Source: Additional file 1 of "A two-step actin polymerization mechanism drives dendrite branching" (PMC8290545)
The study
The authors film the dendrites of PVD, a sensory neuron with a highly branched arbor, in living C. elegans larvae, and compare wild-type worms with mutants in actin regulators (the WAVE regulatory complex, UNC-34/Ena/VASP and UNC-115/abLIM) to test what each does in dendrite development.

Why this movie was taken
It is the wild-type example, a close view of a small part of the arbor at the third larval stage (L3), when PVD elaborates its tertiary and quaternary branches. The worm is immobilised with levamisole under an agarose pad. Myristoylated GFP expressed in PVD marks dendrite shape (grey; it is a morphology marker, not an actin marker). Single panel; each frame is a maximum-intensity projection of a spinning-disk confocal stack (12 steps of 0.75 µm), one every 90 s; the printed clock runs from 00:00 to 58:30 (min:s). Scale bar 5 µm. An arrowhead follows the tip of one dendrite; asterisks mark sites along the dendrite chosen by the authors.

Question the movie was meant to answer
How do the shape, width and length of wild-type dendrites change over time, and where and in what manner do any changes occur?

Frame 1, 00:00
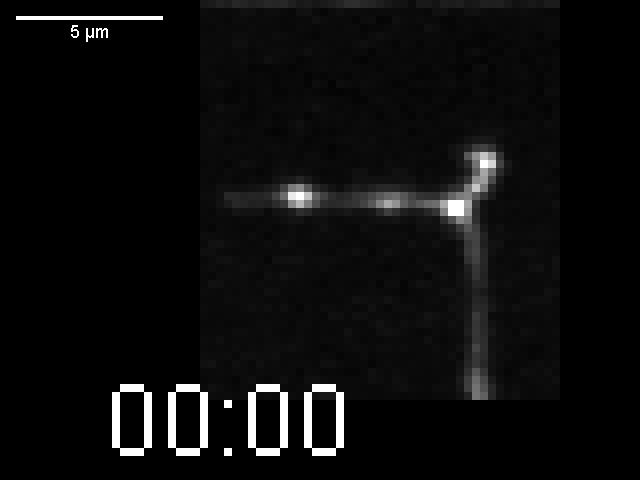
PVD is a mechanosensory and nociceptive neuron whose dendrites spread between the epidermis and its basement membrane in repeated candelabra-like units. Secondary branches leave the primary dendrite, turn into tertiary branches along the body axis, and these bear quaternary branches. From other work, epidermal SAX-7/L1CAM and MNR-1, with muscle-derived LECT-2, bind the receptor DMA-1. DMA-1 and its partner HPO-30 recruit actin regulators, including the WAVE complex, to push out membrane (PMC10411975); ligand contact seems to act largely by preventing retraction of dendrites that grow at random without it (PMC13246438). This movie gives the wild-type baseline: whether a dendrite lengthens steadily at its tip, or whether its width and shape also change along the shaft.

At the start, three processes meet at a junction. The long one running away from it is probably a secondary stem, the one at right angles a tertiary branch, and the stub, about 2 µm long with a rounded, bright end, perhaps the opposite tertiary branch or a young side branch. The presumed tertiary branch is uneven: myristoylated GFP concentrates at the junction and in two swellings about 2 and 5 µm away, joined by thin, dim shaft, and a faint stretch continues a little over 2 µm past the outer swelling. These spots probably hold extra membrane or are locally wider, but the marker cannot show whether actin is enriched there. One frame cannot tell which ends are growing.

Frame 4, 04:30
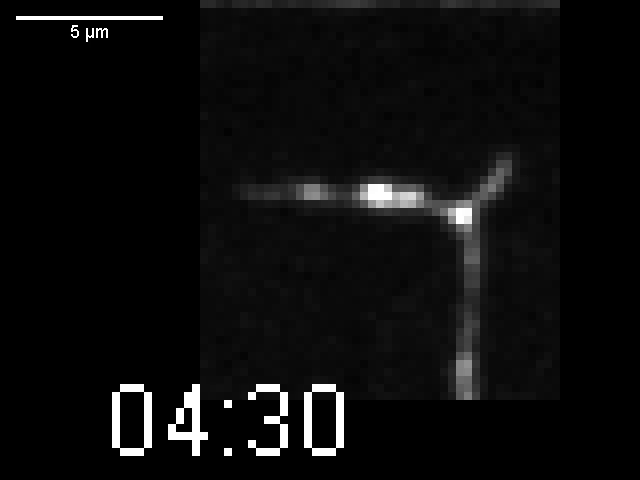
The tertiary branch is remodelling its shaft without advancing its tip, which if anything draws back by up to about half a micrometre. The inner swelling builds up over about three minutes: it is faint and spread out at 01:30, clear by 03:00, and by 04:30 it is as strongly labelled as the junction, elongated and peaking nearly 3 µm from it. The outer swelling fades after 01:30 but stays near 5 µm, so it does not visibly travel inward as a packet. Membrane probably redistributes along the thin shaft, with one site inflating as another empties. Local delivery or actin-driven widening could also contribute, but this marker cannot separate them. Bleaching cannot explain opposite changes in neighbouring sites.

The short process empties its rounded end without lasting growth. The end is weaker and stretched at 01:30, when the process may be slightly longer, and the whole process is thin and dim by 03:00, back at about its starting length. The bulb's membrane therefore did not become lasting length here and probably returned to the shaft. The junction remains strongly labelled, so it is a more persistent accumulation than the shaft swellings.

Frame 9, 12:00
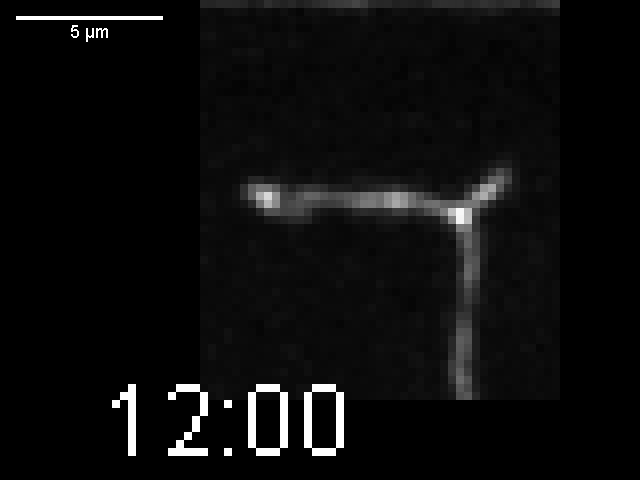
The tertiary branch now loads membrane into its tip while its shaft swellings disperse, still with no net extension. The inner swelling stays strong at 06:00, then stretches and dims, leaving by 12:00 a low, broad thickening that peaks slightly over 2 µm from the junction. The outer swelling fades over the same minutes. The tip draws back about half a micrometre by 06:00; from 09:00 a bulb forms at the formerly thin, faint end and strengthens as the tip regains that distance, a little over 7 µm from the junction.

The sequence fits membrane spreading from shaft to tip, though no packet is seen crossing the gap; local delivery could also make a bulb. Since the bulb grows while the tip advances again, simple bunching of a tip being pulled back is less likely. By 12:00 a dim bulge broadens one side of the shaft just behind the bulb, possibly a small protrusion or a kink, and one frame cannot decide. Swellings on the secondary stem also come and go, so these accumulations are transient there too, while the junction persists. The short process holds its length until 10:30, then starts to shorten by 12:00.

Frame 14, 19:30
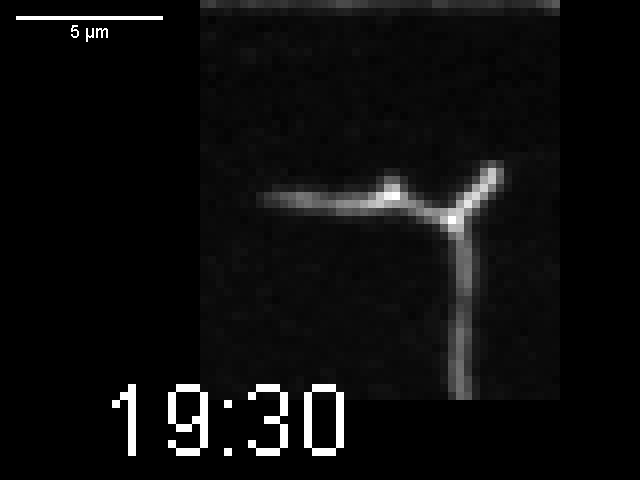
The tertiary branch now forms a side protrusion at a site where membrane had accumulated, probably a nascent quaternary branch. The tip bulb fades at 13:30 and is gone by 15:00, as the shaft swelling just over 2 µm from the junction strengthens. From 16:30 a bud rises there, on the side away from the secondary stem. It is prominent by 18:00 and still under about 1 µm at 19:30, when the shaft bends toward it. Swelling therefore precedes budding, which suggests membrane is stocked locally before actin, probably recruited by DMA-1 and HPO-30, pushes it outward; the swelling could itself be an early actin-driven widening, and the marker shows only the membrane.

The tertiary tip becomes thin and dim and draws back by about 0.8 µm, so material may be shifting from tip to shaft. The bulge behind it disappears and did not become a branch. The short process shortens to just under 2 µm as it bunches into a strong, rounded end at 15:00, then regains about 0.6 µm by 16:30 with membrane spread along its length. Here retraction loads the end, and the loaded end then extends again, supporting the bulb as a membrane reserve.

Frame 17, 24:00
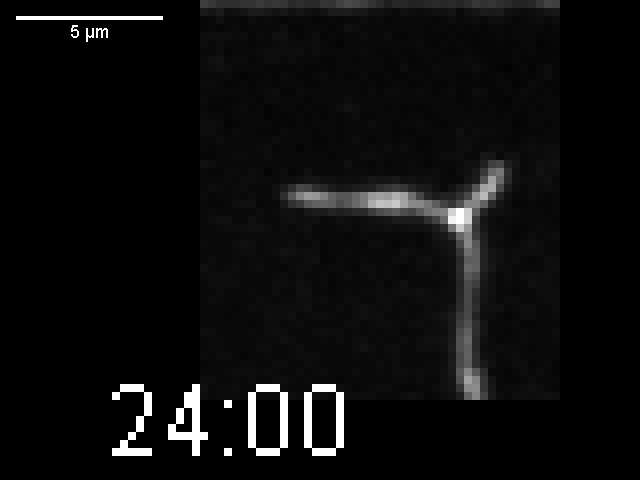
The tertiary branch takes back its side protrusion, so the probable quaternary branch of the last note was a transient, filopodium-like attempt. By 21:00, within one 90 s interval, the bud is gone and a compact swelling remains at its base, about 2.4 µm from the junction, suggesting its membrane was reabsorbed into the shaft. Actin in the bud was probably not stabilised, perhaps because DMA-1 lacked enough epidermal ligand there, but neither is visible.

The leftover accumulation stays mobile. At 22:30 the strongest site is only about 1.4 µm from the junction, with a slight bulge; by 24:00 it has weakened, and a broad swelling lies again near 2.4 µm. This could be one packet moving back and forth or separate sites filling and emptying. Swelling may permit budding, but it does not commit the site to a branch.

The tertiary tip meanwhile retracts another half micrometre, to about 6 µm, and gathers a modest bulb by 24:00, which favours bunching during retraction. The short process dims without clearly shortening.

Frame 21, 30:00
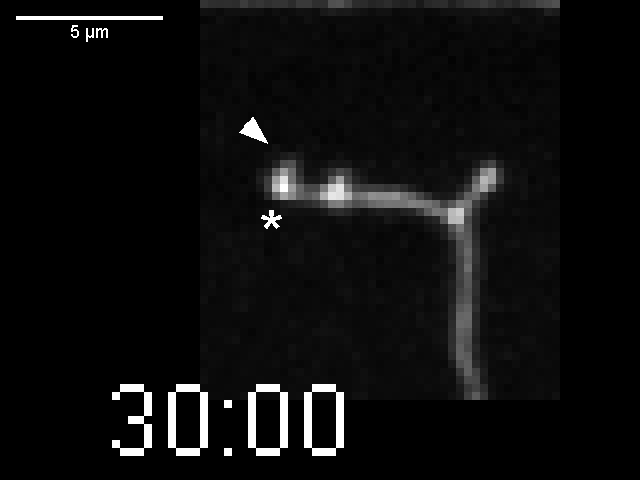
The tertiary branch now pushes outward from its swollen tip, turning sharply away from the secondary stem, as a nascent quaternary branch would. At 25:30 the tip bulb disperses and the strongest swelling remains about 2.4 µm from the junction. By 27:00 that swelling has dimmed while accumulations appear near 4 µm and at the tip, suggesting outward redistribution of membrane, although no packet is caught moving. The tip bulb intensifies by 28:30 and sends out a protrusion under about 1 µm long by 30:00. Swelling again precedes outgrowth here, as if membrane were stocked before actin, invisible here, drives it out.

The 4 µm site buds at 27:00, nearly flattens at 28:30, then swells and buds again, so a failed site can be reused within minutes. The tip bulb strengthens as the tip regains roughly half a micrometre, so my explanation of bunching during retraction is not sufficient. The short process lengthens briefly at 27:00, then draws back into a rounded end.

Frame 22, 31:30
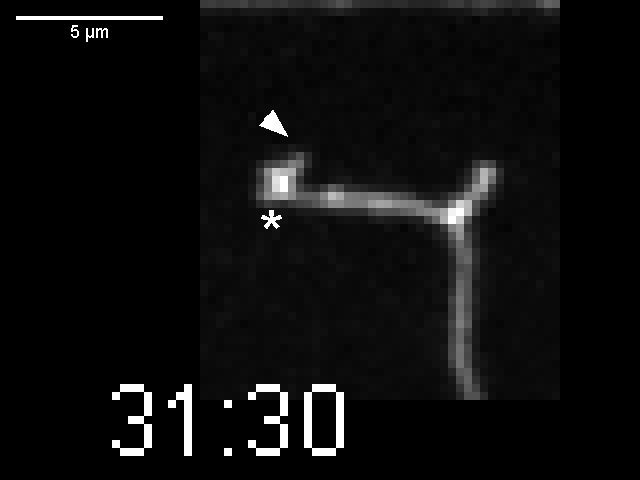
The tertiary branch keeps its outgrowth at the swollen tip while giving up the competing bud on its shaft. The tip bulb widens, and the protrusion leaving it becomes a distinct, thinner process about 1 µm from the bulb's centre, only slightly longer than before and now slanting back toward the junction. A narrow process on a broad, strongly labelled base fits actin-driven extension from a membrane stock, with the base not yet used up. The swing in direction suggests that the process is still exploring, probably before firm adhesion to epidermal ligand, though neither is visible.

Meanwhile the 4 µm site loses its second bud within 90 s and keeps only a small, dimmer swelling, so reuse did not stabilise it. Both its neighbours, the tip bulb and the junction, gain: the junction brightens clearly. The site's membrane may have drained either way along the shaft, but no transfer is seen. The short process slims without clearly lengthening.

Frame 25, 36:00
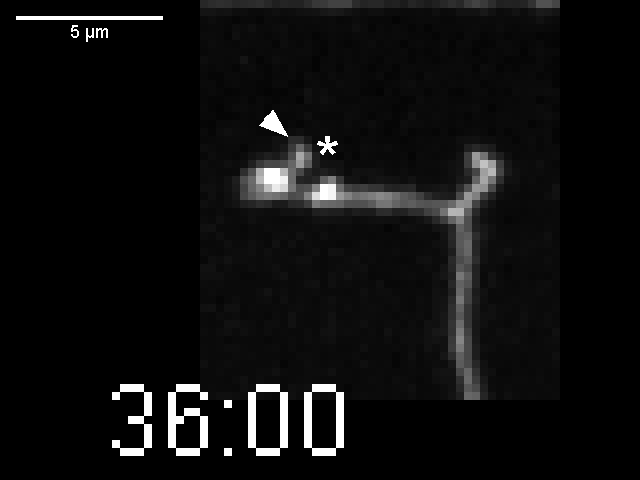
The nascent quaternary branch now fills its own tip with membrane and then thins as it lengthens, repeating the swell-then-extend pattern within the outgrowth itself. By 33:00 its end thickens while the bulb at its base dims. By 34:30 the end is rounded and bright, and by 36:00 the process is slender, dimmer and perhaps half a micrometre longer than at 31:30. Base-to-tip transfer fits the first step, but the base then refills beyond its earlier level, so membrane must also arrive by other routes or return from the process. The base also spreads slightly outward along the tertiary axis, possibly resumed tertiary growth.

The 4 µm site budges up again at 33:00, flattens at 34:30 and re-inflates by 36:00, still without a stable branch. The short process likewise gains a swollen end, then slims into a longer hook. The junction meanwhile dims markedly, so I overstated its persistence: it too may act as a drainable reserve.

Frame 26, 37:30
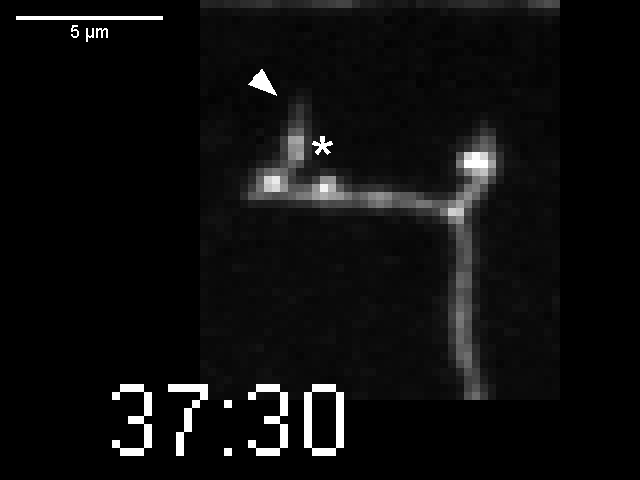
The nascent quaternary branch now makes its fastest advance so far, about 1.5 µm in 90 s, and straightens to run roughly perpendicular to the tertiary branch. Its leading part is thin and faint, while a swelling occupies the shaft near where the tip lay at 36:00. This suggests that the new length grew out from a stocked former tip, probably by rapid actin polymerisation. Growth is therefore saltatory, with slow, exploratory minutes followed by a burst.

The basal bulb shrinks and dims during the same interval, and the 4 µm site weakens without branching, leaving only a low bulge. Both fit membrane being drawn into the outgrowth, although no transfer is seen and the short process gains signal too, so losses cannot all be assigned to one branch. That process gathers its hook into a compact, bright end with a faint extension beyond it, perhaps a new protrusion starting from a refilled tip; folding in the projection could also concentrate its signal.

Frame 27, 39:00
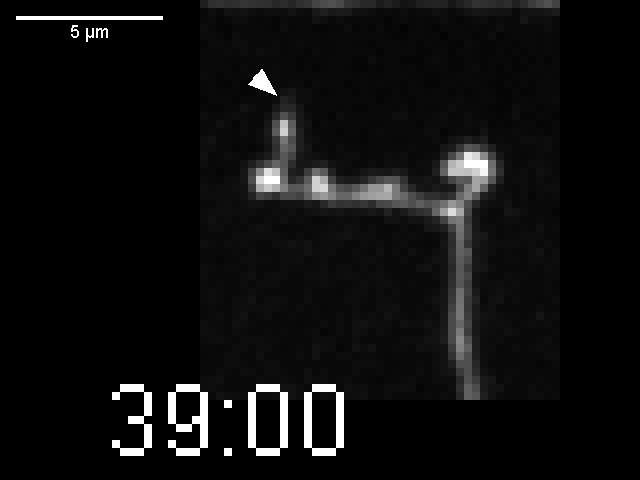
The nascent quaternary branch now pauses after its burst and fills the new length with membrane. Its tip gains nothing measurable, but the shaft swelling lies roughly half a micrometre farther out, compact and closer to the faint tip, while the shaft behind it becomes thin and even. This is the closest the movie has come to showing an accumulation move along a dendrite, although one site emptying as the next fills would look the same. Restocking near the tip probably prepares for another extension, as in earlier cycles.

The basal bulb brightens again without the branch visibly shortening, so membrane must reach it from elsewhere, and its dimming at 37:30 was not simple one-way use. The tertiary shaft also swells again near 2.4 µm, and the 4 µm site rises slightly into a bud. The short process loses its faint extension and curls back into a thick, strongly labelled hook, so that possible new protrusion did not last.

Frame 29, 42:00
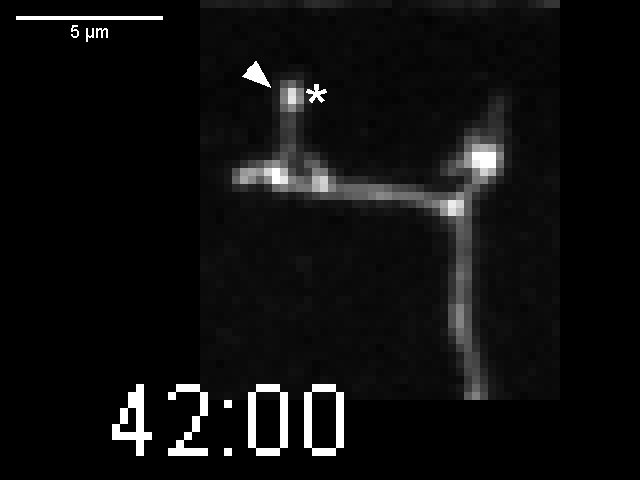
The nascent quaternary branch now restocks its tip with membrane and then lengthens by about 0.7 µm, nearly all of it after 40:30. At 40:30 its shaft swelling lies about half a micrometre nearer the base and the tip is only slightly fuller, without having advanced. By 42:00 the branch has extended and the myristoylated GFP is concentrated in a compact terminal bulb, marked by the authors, on a thin, even shaft. Filling and extension therefore fall within the same 90 s and their order cannot be told. The inward shift weakens my 39:00 reading of steady outward movement; membrane probably redistributes both ways, or separate sites fill and empty.

The basal bulb elongates by about half a micrometre along the tertiary axis by 42:00, probably resumed tertiary growth. The 2.4 µm swelling largely disperses as the junction brightens. The 4 µm bud leans toward the quaternary branch and seems to touch it at 40:30, then separates; the projection cannot establish contact.

The short process breaks up its hook and then, from a compact, strongly labelled site, extends a thin, faint protrusion over 1 µm long, again fitting growth from a local stock.

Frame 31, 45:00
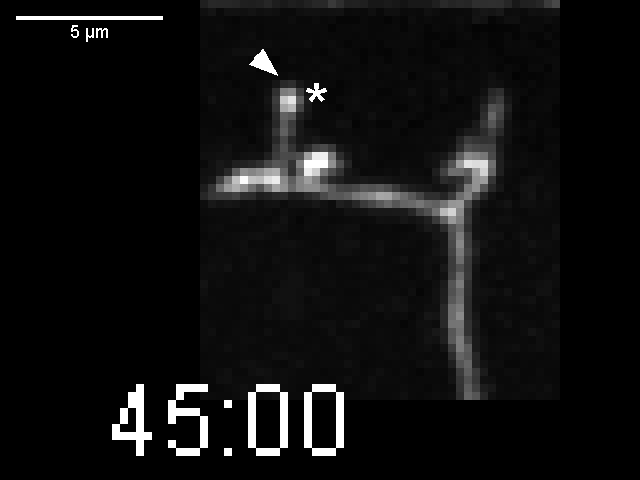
The tertiary branch resumes growth along the body axis, supporting my earlier suspicion. Between 43:30 and 45:00 its end advances by almost 1 µm, as the strongest part of the bulb beneath the quaternary branch shifts outward by about the same distance. The swelling stretches into the new length, as expected if stored membrane supplies it, though incoming material could do the same.

The 4 µm site makes its most substantial bud yet, about 1 µm long. It fills strongly by 43:30, then swings from the quaternary branch toward the junction, so the contact suspected at 40:30 did not hold. It may become a second quaternary branch, but earlier buds there failed.

The quaternary branch empties its terminal bulb along the shaft while advancing slightly at 43:30, then draws its tip back by about 0.4 µm as the bulb refills by 45:00, so this bulb may be gathered by retraction as much as delivered for growth. The short process likewise drains its compact site as its protrusion lengthens, then partly draws back, with a swelling forming inside the protrusion. Stocking therefore permits extension without ensuring that it lasts.

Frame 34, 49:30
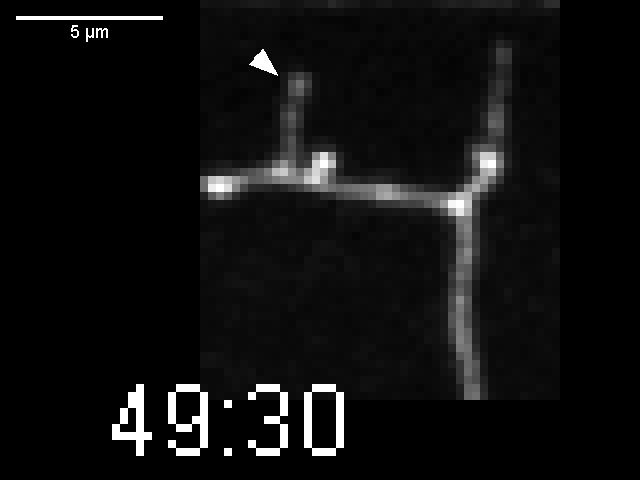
The formerly short process now makes the main advance, extending about 1.6 µm between 46:30 and 48:00, then holding or slipping back slightly. Its swollen elbow persists and compacts by 49:30, so this burst did not simply exhaust the local stock; actin-driven extension probably also drew membrane from elsewhere. Running roughly parallel to the nascent quaternary branch, it looks more like a quaternary-type branch than the opposite tertiary branch I first suggested.

The tertiary branch redistributes its swelling outward: a small distal accumulation appears at 46:30, strengthens by 48:00 and dominates at 49:30 as the swelling beneath the quaternary branch empties. This favours transfer into the growing tertiary end, though that end now meets the field edge and further growth cannot be measured.

The quaternary branch drains its bulb into its shaft, then gains about 0.3 µm by 48:00 and keeps it, ending with a faint new tip swelling. The 4 µm bud dims at 48:00 but refills rather than vanishing, its most durable attempt yet.

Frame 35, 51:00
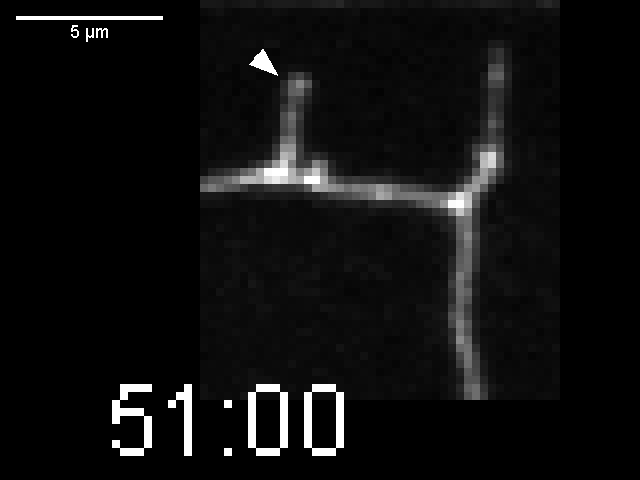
The tertiary branch restocks the base of the quaternary branch, while the 4 µm bud shrinks. Within 90 s the distal accumulation disappears, and myristoylated GFP concentrates about 2 µm nearer the junction, spreading into the lowest part of the quaternary shaft. The 4 µm bud loses roughly half its length and keeps a strongly labelled foot, suggesting that its membrane drains back into the shaft. Both neighbours could have supplied the quaternary base. The distal swelling may instead have moved beyond the field edge, so the outward transfer I favoured at 49:30 was either brief or has continued out of view. The tertiary shaft still reaches that edge, so no retraction is demonstrated.

The quaternary branch holds its length and its small tip swelling. The formerly short process adds a second swelling to its new part, about 1.5 µm beyond the first and just behind the tip, while the first stays in place only slightly weaker and the tip holds or slips back slightly. A new site therefore fills without the old one emptying, which argues against a single packet moving outward and fits restocking after a burst. Its elbow stays full.

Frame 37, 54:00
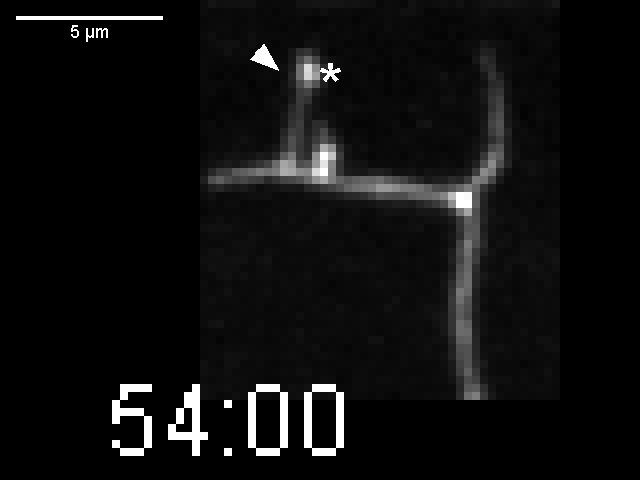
The quaternary branch now moves its growth stock from base to tip and lengthens by about 0.5 µm. Its basal bulb dims by 52:30 as one swelling appears low in its shaft and another stretches along its end. By 54:00 a compact, marked terminal bulb caps a thin, dim shaft. This order favours outward membrane redistribution, though no single packet is followed. Here the tip fills while advancing, so stocking and extension can overlap.

The 4 µm bud, now nearly 5 µm from the junction, refills its foot and then makes its longest outgrowth yet, over 1.5 µm including a faint leading end, so its shrinkage at 51:00 was no terminal failure. It may become a second quaternary branch if actin and adhesion stabilise it.

The formerly short process bends and thins without lengthening. Its distal swelling disperses without a new burst, and its elbow then empties as the junction brightens, suggesting inward return. The tertiary end fades just inside the field edge, perhaps a slight retraction.

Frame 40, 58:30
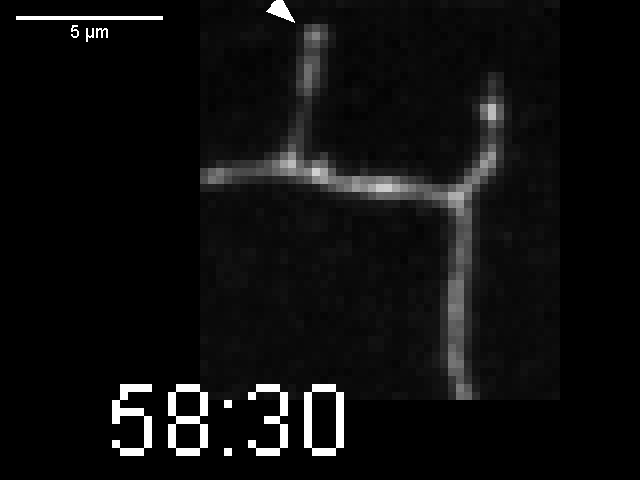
The nascent quaternary branch lengthens by about another 0.7 µm while its terminal bulb spreads, regathers and spreads again. At 55:30 the bulb is drawn out along the advancing end; by 57:00 it is compact again just behind a thinner leading end, and the authors mark it; by 58:30 it has become a stretched, dimmer segment with a small new tip swelling. The tip advances in every interval, so cycles of filling and stretching accompany growth rather than alternate with pauses. This again fits a local membrane stock feeding probably actin-driven outgrowth.

The 4 µm bud collapses by 55:30, regrows to about 1 µm by 57:00, then vanishes, leaving a small shaft swelling. The second quaternary branch I proposed was therefore not established. The 2.4 µm site fills at 55:30, drains at 57:00 and refills by 58:30, when the junction has clearly dimmed, suggesting redistribution between them.

The formerly short process retracts about 1 µm, mostly by 57:00, before a compact swelling appears behind its tip; here retraction may concentrate membrane. The tertiary end draws back slightly, then regains the field edge by 58:30. Over the movie, swellings often precede growth, but they also follow retraction and do not ensure a lasting branch.

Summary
PVD builds its arbor by trial: its dendrites fill and empty local swellings, push out thin processes, and keep only some of them. From other work, DMA-1 and HPO-30 recruit the actin machinery, and epidermal ligand largely protects branches from retraction (PMC10411975, PMC13246438); this movie shows only membrane.

Until 24:00 the presumed tertiary branch rearranged its swellings, made and withdrew a side bud (16:30-21:00), and shortened from nearly 8 to about 6 µm, with a partial recovery around 09:00-12:00. From 28:30 its swollen tip turned outward into a probable quaternary branch, which jumped about 1.5 µm between 36:00 and 37:30 and reached nearly 5 µm by 58:30 through pauses, one small pull-back (43:30-45:00) and smaller advances. The tertiary end resumed growth along the body axis, most clearly at 43:30-45:00. The site 4 µm from the junction budded repeatedly from 27:00 to 57:00 without leaving a branch. The short process extended about 1.6 µm at 46:30-48:00, then partly retracted, finishing roughly twice its starting length. Swellings probably stock membrane for growth or are an early actin-driven widening, although they also follow retraction.

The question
Wild-type dendrites lengthen in bursts, with pauses and reversals, while swellings form and disperse at tips, bases and shaft sites. Saltatory extension and retraction of tertiary branches is also reported elsewhere (PMC6605669). Growth often follows swelling: a full tip precedes the outgrowth at 28:30-30:00, the swollen tip of 34:30 is followed by thinning and the 37:30 burst, and the terminal bulb regathered at 57:00 stretches into new length by 58:30. The link is not strict, since the 2.4 µm and 4 µm sites swelled and budded without lasting branches, and the short process emptied its first bulb without lasting growth. In the authors' companion movie without UNC-34, marked swellings persist and fail to make filopodia, so swelling and thin outgrowth are probably separable steps.

The movie answers clearly for length and position, but only partly for width and cause. These dendrites are near the resolution limit and the strongest swellings saturate the display, so brightness and true width are hard to separate, and 90 s gaps hide membrane transfer. It is one small region of one arbor.

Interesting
1. The 4 µm site repeatedly buds and fails. It may carry a lasting landmark, such as clustered DMA-1 or actin regulators, while lacking adhesion that stabilises a branch. In another movie of this study the authors mark UNC-34 enriched at branching sites before initiation, which makes such a landmark plausible. The reuse is clear; the cause is a guess. Filming tagged DMA-1, SAX-7 and an actin marker together could test it.

2. The quaternary branch arises when the tertiary tip turns, and the tertiary branch then resumes from the base of that turn. A growing tip may thus split its path instead of adding a side bud behind itself. I am fairly confident of the order, less of branch identities. Faster imaging of whole candelabra units would show how common this is.

3. The secondary stem is about twice as strongly labelled at 58:30 as at 00:00, without measurable widening, but nearly all of that rise comes in the first 20 minutes, before the lasting quaternary branch appears. New membrane could be supplied ahead of branching, so branch growth itself is not the trigger; a change of focus or of worm position could equally explain it, and confidence is low. Volumetric measurement, or photobleaching the stem and timing marker recovery, could separate focus from supply, and blocking secretory traffic could test for delivery.

